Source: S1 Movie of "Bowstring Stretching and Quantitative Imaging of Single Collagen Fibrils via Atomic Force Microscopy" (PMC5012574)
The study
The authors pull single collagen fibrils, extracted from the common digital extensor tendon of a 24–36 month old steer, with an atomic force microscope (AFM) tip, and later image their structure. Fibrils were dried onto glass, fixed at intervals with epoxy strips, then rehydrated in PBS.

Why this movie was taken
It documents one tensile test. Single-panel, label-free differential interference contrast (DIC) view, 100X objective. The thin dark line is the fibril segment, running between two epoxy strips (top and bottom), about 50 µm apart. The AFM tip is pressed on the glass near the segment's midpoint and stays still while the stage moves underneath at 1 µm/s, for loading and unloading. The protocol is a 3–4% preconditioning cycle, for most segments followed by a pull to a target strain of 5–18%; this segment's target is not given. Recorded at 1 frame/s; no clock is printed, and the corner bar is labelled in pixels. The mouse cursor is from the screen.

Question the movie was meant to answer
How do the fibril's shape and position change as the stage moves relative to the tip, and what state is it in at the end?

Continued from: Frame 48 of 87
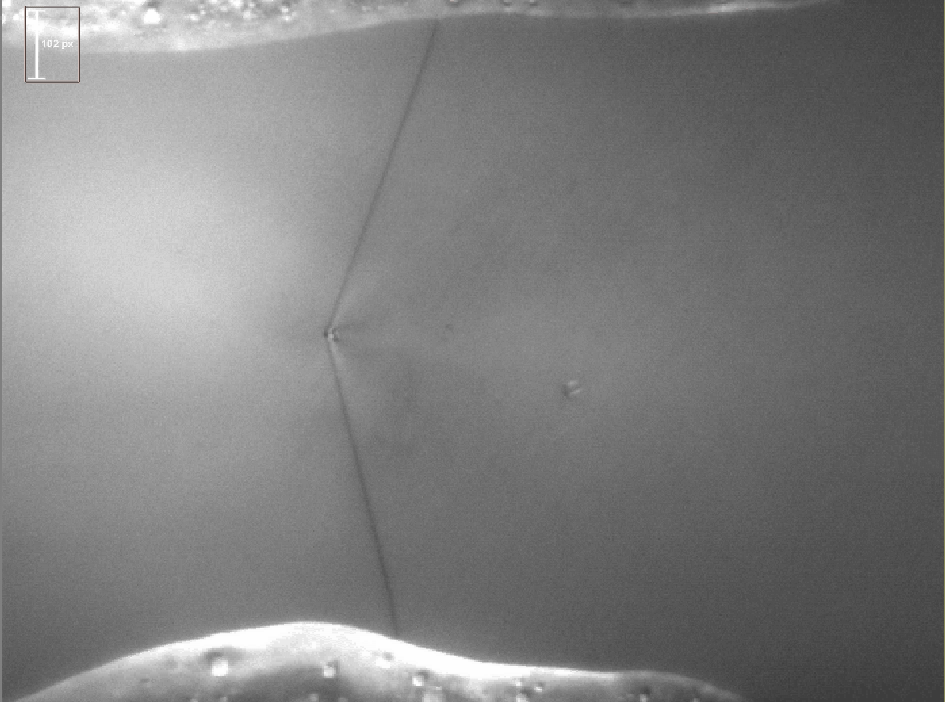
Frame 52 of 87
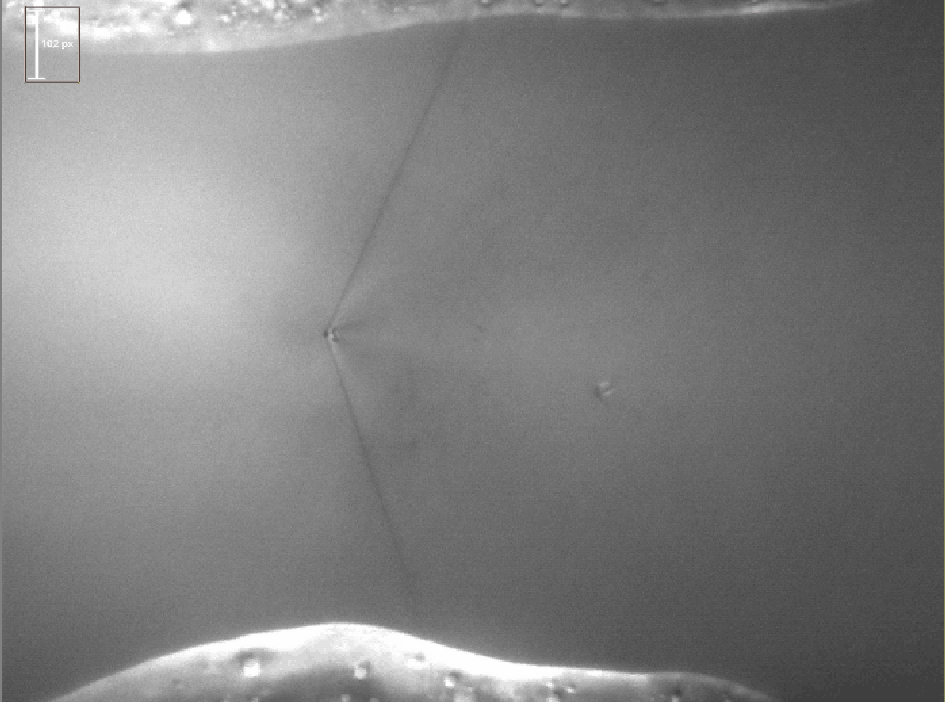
The fibril is now loaded well past anything it felt in preconditioning. The anchors advanced at a steady pace, roughly 2.6 µm in four seconds, while the tip held the middle, so deflection rose from about 7.5 to nearly 10 µm. Added path climbed from about 4.5% to roughly 7.5–8%, more than twice the earlier peak. Both arms are straight, so strain is probably spread fairly evenly.

The lower exit from the epoxy has lagged further, to roughly 1 µm along the edge, and the lower arm now runs straight into it. The fibril has probably come loose from the outer two or three micrometres of glue, so its true strain is a little below the visible value.

In fibrils of this tendon, sliding is thought to continue at high strain without late stiffening, and stretching to rupture leaves kinks and denatured molecules [PMC5849720]. Some lasting disruption is therefore possible, though nothing here shows it directly.

The collagen fades in contrast, most in the last second and toward the anchors, especially the lower one. Parts of one straight arm fade unequally, so focus is likelier than angle alone, perhaps with the ends lifting off the glass. A broken arm should recoil, yet both keep their taut V.

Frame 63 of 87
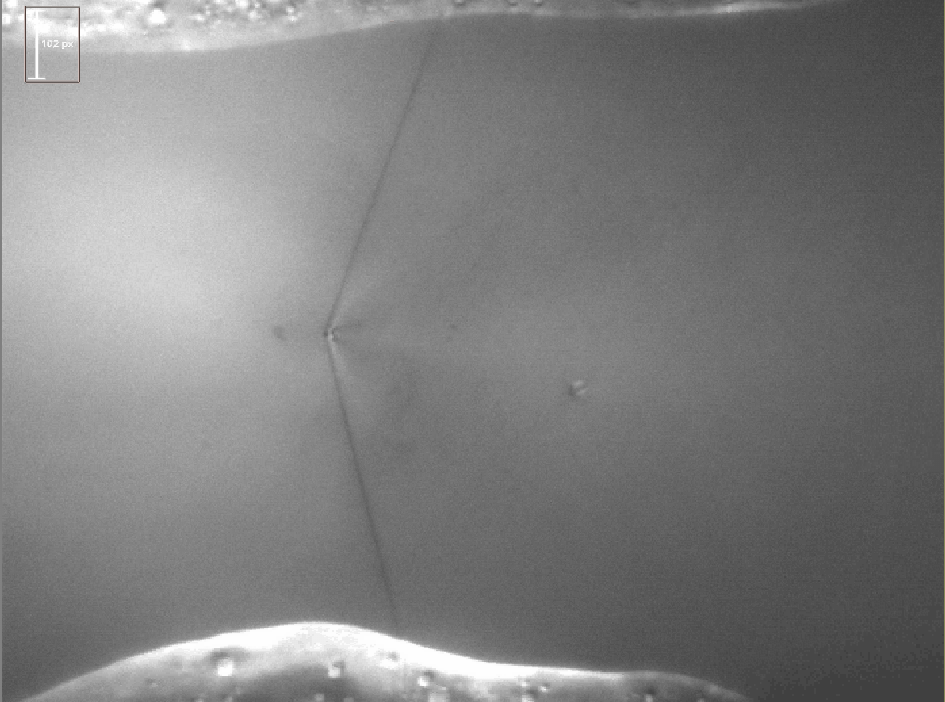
The fibril has passed the peak of its main pull and is now shortening under tension. The anchors advanced about 2.5 µm more, raising the deflection to about 12 µm and the added path to roughly 11%, slightly less in true strain because of the length freed at the lower epoxy edge. They then reversed and came back about 4.5 µm in seven seconds, leaving between 7.5 and 8 µm, or nearly 5%.

Both arms still meet the tip as a straight V, so the collagen has taken up about 6% of the path as it was released. Stretched helices and cross-linked molecules probably supply this recoil. Any lasting elongation must be below about 5%, since more would already show as slack; the rest of the unloading will test this.

The lower exit still lies displaced along the epoxy edge, so the loosened lip has not regripped the fibril. The lower arm faded, turned bright near its anchor at the peak, then darkened again; the far end of the upper arm did much the same. That reversibility along straight arms supports a focus or height effect over rupture. A small mark moving away with the glass sat at the tip at the turning point, so it is probably swept residue rather than broken fibril.

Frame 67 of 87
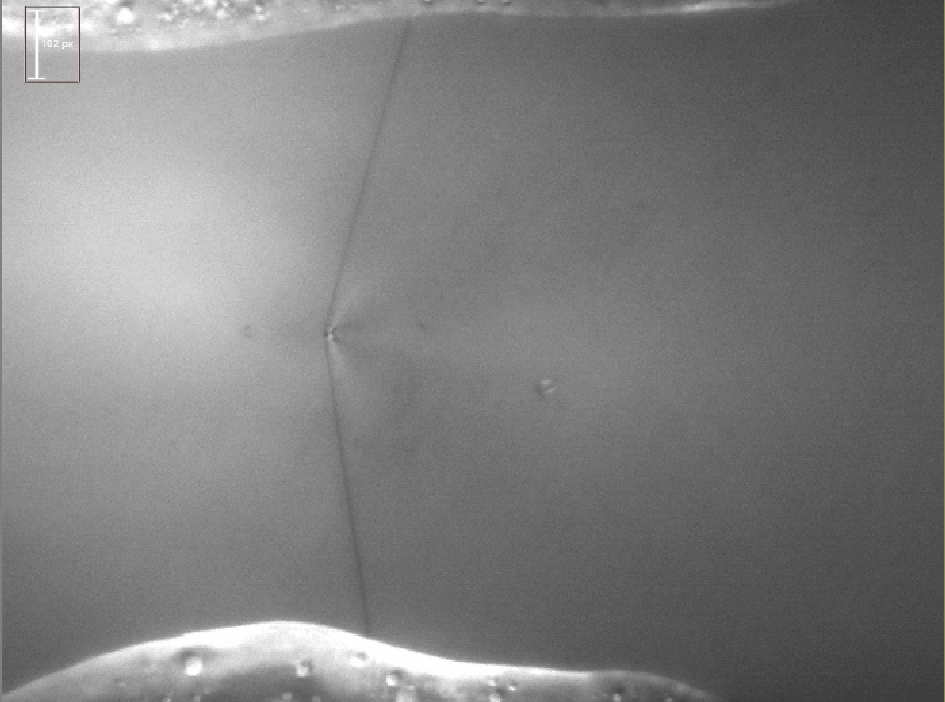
The fibril is still shortening elastically as its load comes off, and it has now given back most of the main pull. Both anchors retreated another 2.5–2.7 µm at a steady pace past the stationary tip, lowering the deflection from between 7.5 and 8 to just over 5 µm and the added path from nearly 5% to about 2.3%.

Both arms remain close to straight and still meet the tip in a sharp V, with no slack visible. The collagen has therefore taken up nearly 9% of path since the 11% peak, and any lasting elongation must now be below about 2.3%. Recoil this large suggests that most cross-links held, with helices shortening and slid molecules probably drawn back into register, although local damage could exist without changing overall length.

The lower exit from the epoxy is still about 0.4 µm behind where it sat at this stage position during loading, so the lip there stays loosened. The last part of unloading is the stricter test: after preconditioning, slack had begun to show by about 2.7 µm deflection, so an earlier appearance would point to added molecular slip.

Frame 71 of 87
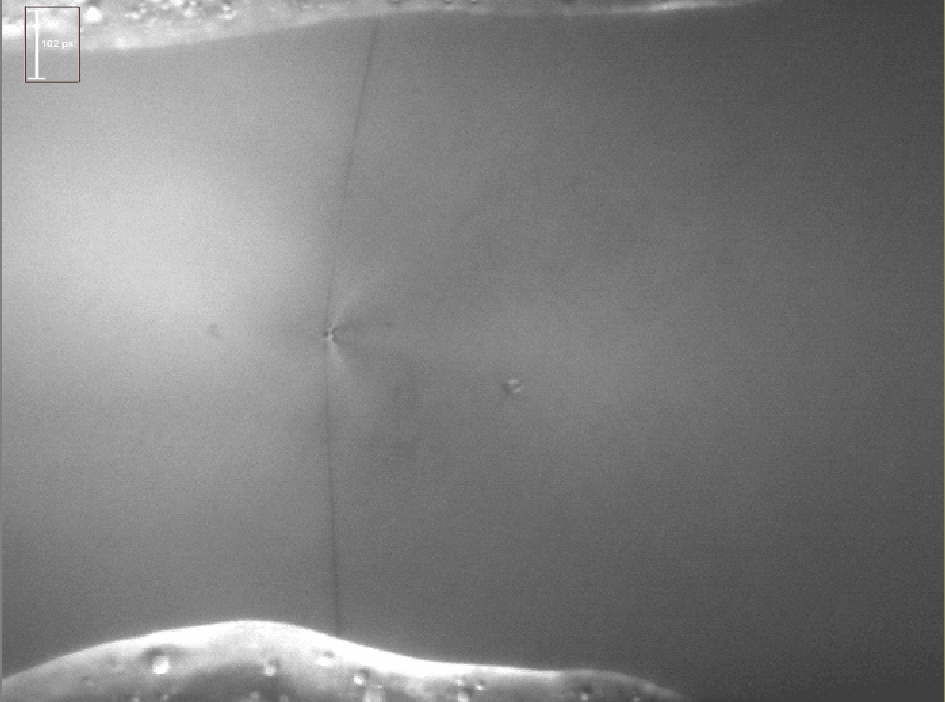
The fibril is nearing the end of its recoil, and the V is starting to soften as tension falls. Both anchors came back another 2.7 µm at a steady pace, lowering the deflection from just over 5 to about 2.8 µm and the added path from 2.3% to roughly 0.6–0.7%.

The upper arm now bows gently outward by about 0.2 µm, while the lower arm is still straight. At the same deflection after preconditioning both arms bowed by about this much, so slack is appearing no earlier than before, and perhaps slightly later. The main pull has therefore left no visible sign of extra molecular slip.

Any lasting or slowly recovering elongation must be below about 0.7%, against the 11% peak, so cross-linked molecules have returned nearly all the stretch. The curve is faint, and renewed friction with the glass could produce it in a fibril of nearly original length; collagen freed at the lower epoxy edge could also alter the balance between the arms. Both ends remain anchored, with no break visible.

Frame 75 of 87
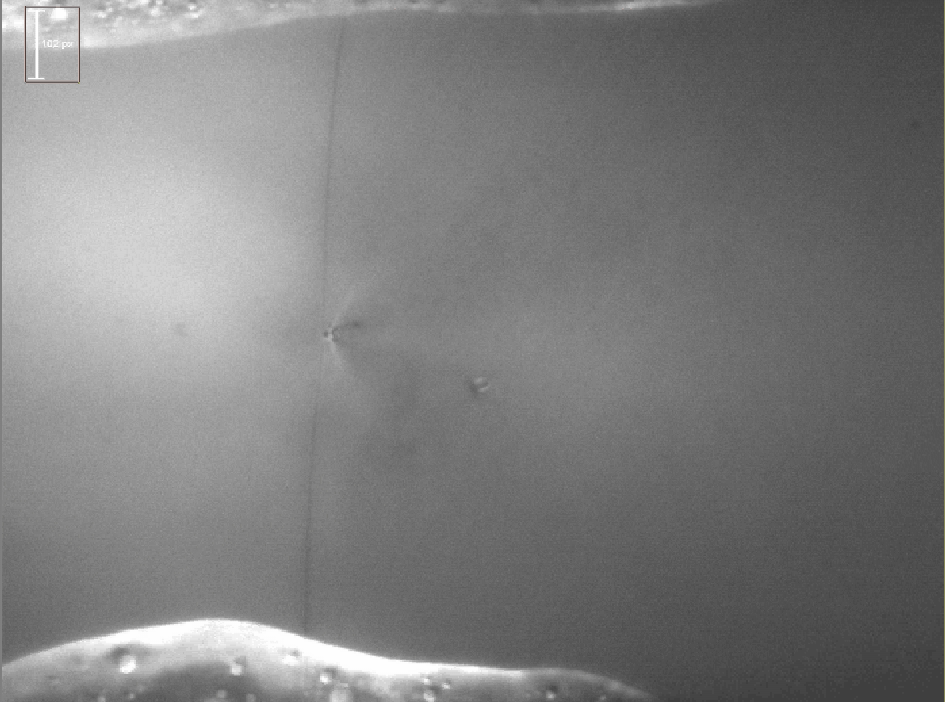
The tip's load is now almost gone, and the collagen has given back nearly all of its length. The clamped ends retreated steadily by about 2.8 µm. On the way the lower arm swung past the tip, a sign of slackness, when the middle was still about 1 µm off the anchor-to-anchor line. The fibril now lies at the tip or within half a micrometre of it, and this bow has flattened to about 0.3–0.6 µm, most curved in the upper arm.

A lasting 0.5% elongation would bow the fibril by about 2 µm in this plane, far more than is seen. The visible excess is about 0.1% or less after an 11% peak, no more than after preconditioning. The collagen's cross-links probably kept most sliding recoverable, with final recoil and rewetting continuing as tension fell. Slack lifted out of the focal plane, or stretch trapped by adhesion to the glass, could still hide some elongation. The fibril looks continuous and anchored, but local molecular damage cannot be seen here.

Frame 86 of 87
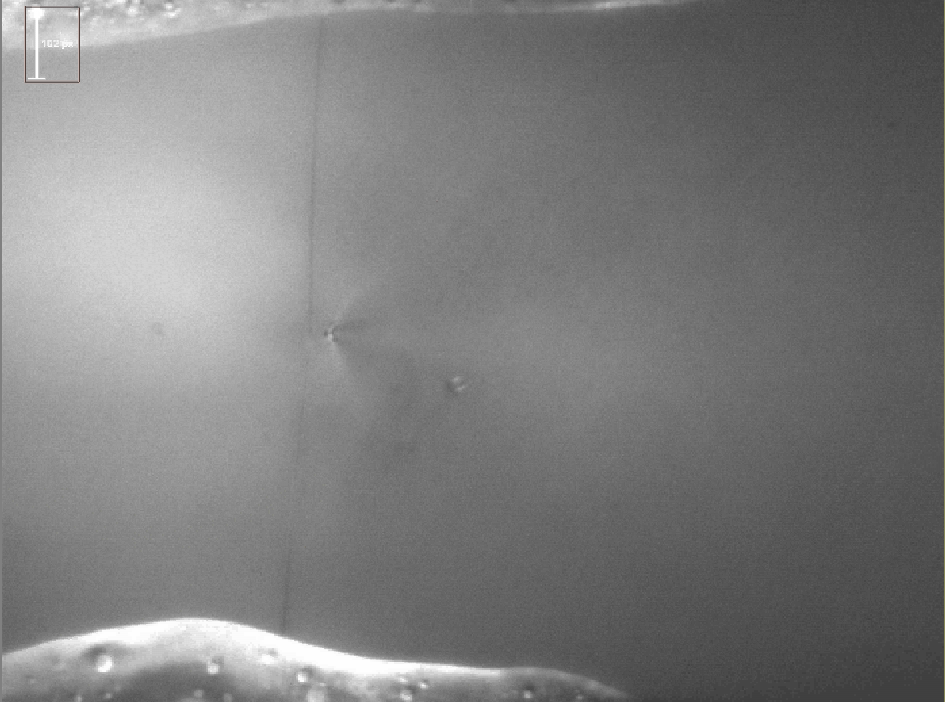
The fibril has separated from the tip and ends the test unloaded, with both ends still anchored. The glass retreated about 2 µm in the first few seconds and then stopped, leaving a gap of roughly 1.6 µm that has held steady for some seven seconds.

During release the middle lagged behind the anchors, so the bow switched sides and now leans about 0.6 µm toward the tip. The tip probably stuck to the collagen briefly and dragged it back; drag from the glass could have done the same. The unchanging bow suggests little tension, or adhesion pinning the shape.

This curve holds only a few hundredths of a percent extra path, so almost none of the 11% peak remains as visible length. That favours largely elastic recoil by cross-linked molecules. Much of the lower arm is very faint, but over the still seconds it can be followed down to its anchor, mostly dark and turning weakly bright for a short stretch. The same reversal appeared near the peak in a taut arm, so focus or height is a much likelier cause than a break. Hidden slack, adhesion-trapped stretch or local molecular damage remain possible, which is why structural imaging must follow.

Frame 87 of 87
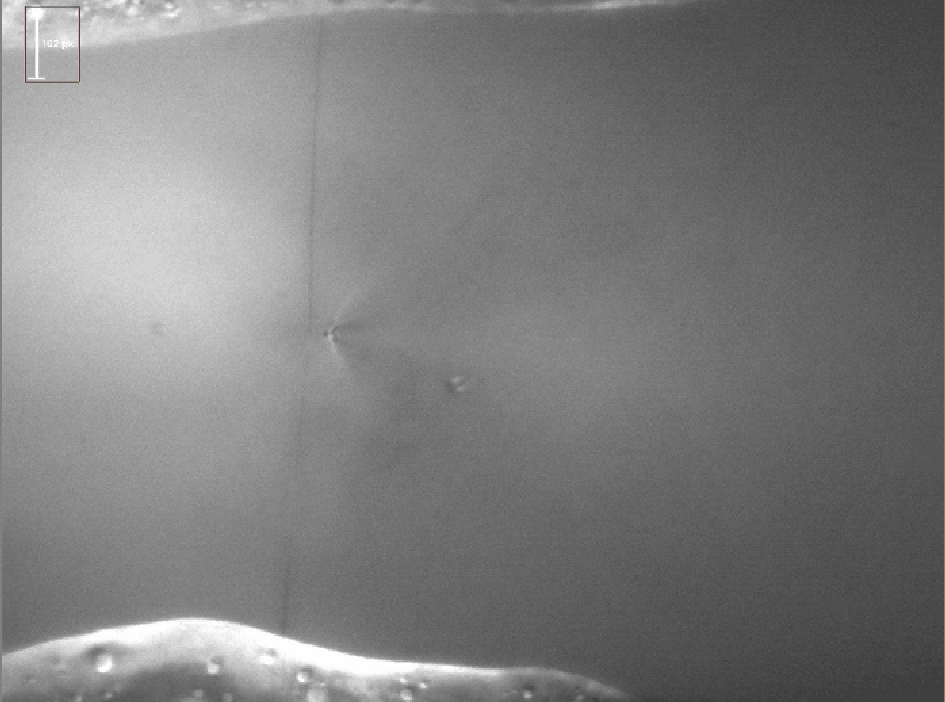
The fibril did not visibly change in this last second: it remains unloaded and anchored at both ends, about 1.6 µm from the tip, with the same slight bow toward it. The faint stretch of the lower arm still lines up with the clearer pieces above and below it, so an intact fibril remains the likelier reading.

The collagen therefore ends close to its starting length and shape after a pull that added roughly 11% to its path. Over this rest it neither tightens nor sags further, so recovery is either complete, slow, or hidden by adhesion to the glass. Cross-links probably returned most of the slid and stretched molecules to register.

Recovered length does not prove undamaged structure. In other work, fibrils of this tendon pulled to rupture carried repeated kinks and denatured collagen along their length [PMC5849720]. This one was stretched less and did not break, and DIC cannot resolve such damage.

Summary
A tendon collagen fibril carries load along its axis. Other work shows that molecular kinks straighten first, then helices stretch and neighbouring molecules slide against cross-links. Here the tip turned sideways displacement into axial stretch, because epoxy held both ends while the glass moved. Distances assume a 50 µm segment; strains do not depend on that scale.

The fibril met the tip at about 10 s. The bend then spread outward, and the fibril faded along with it and stayed fainter, probably as the collagen peeled off the glass. Deflection reached about 6.5 µm near 20 s, adding 3–3.5% to the path. The fibril recoiled and had left the tip by 30 s, keeping a shallow bow of about 1 µm.

Reloading began near 37 s and peaked at about 55 s at 12 µm, or roughly 11% added path. Once the old peak was passed, near 46 s, the lower exit from the epoxy began to lag and stayed displaced, so the fibril probably came loose from the outer lip of the glue. During unloading the collagen shortened as a mostly straight V and became clearly slack only near 70–74 s, no earlier than after preconditioning. It then separated from the tip and rested to 86 s, anchored and near its starting length. Cross-linked molecules probably supplied the recoil.

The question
The movie answers the question about shape and position clearly, and the one about final state partly. As the glass carries the anchors past the fixed tip, the fibril changes from a line (frame 1) to a V, and relaxes to a shallow bow after each pull. Frames 14–25 show preconditioning, 31–38 the rest, 41–52 the main loading, 63–75 recoil and 86–87 the end.

The fibril ends unloaded and anchored, about 1.6 µm from the tip and almost back in place, with a slight bow toward the tip. It is very probably intact, since the faint lower arm can be followed to its anchor. Force, out-of-plane slack and molecular damage are not visible.

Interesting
1. The lower anchor loosens during the main pull. The exit point travels with the epoxy up to about frame 46, lags by roughly 1 µm by frame 52, and at frame 67 is still about 0.4 µm behind its place at the same stage position in loading (frames 44–45). The fibril probably pivots two or three micrometres deeper under the glue, which would make the true peak strain slightly less than 11%. I am confident of the shift, less so of the cause; the lip itself could have deformed. Marks along the fibril beside the glue would test it.

2. The fibril loses about a quarter of its contrast in the first pull and does not regain it at its old orientation, so DIC angle alone cannot explain this. It ends fainter still, most strongly below the tip's level, with one stretch reversed from dark to bright. Lifting out of focus is likeliest; thinning is possible, as ruptured fibrils of this tendon lose about 25% of their height [PMC5849720]. A focus series followed by AFM imaging would decide.

3. Added path of about 11% leaves about 0.1% or less visible excess. That is notable because the divalent cross-links of this tendon are thought to restrain sliding poorly [PMC5849720]. Length may recover even where molecules are disrupted. Confidence is moderate, since adhesion could trap stretch. AFM measurement of banding, plus a peptide probe for denatured collagen, would separate recovery of length from recovery of structure.

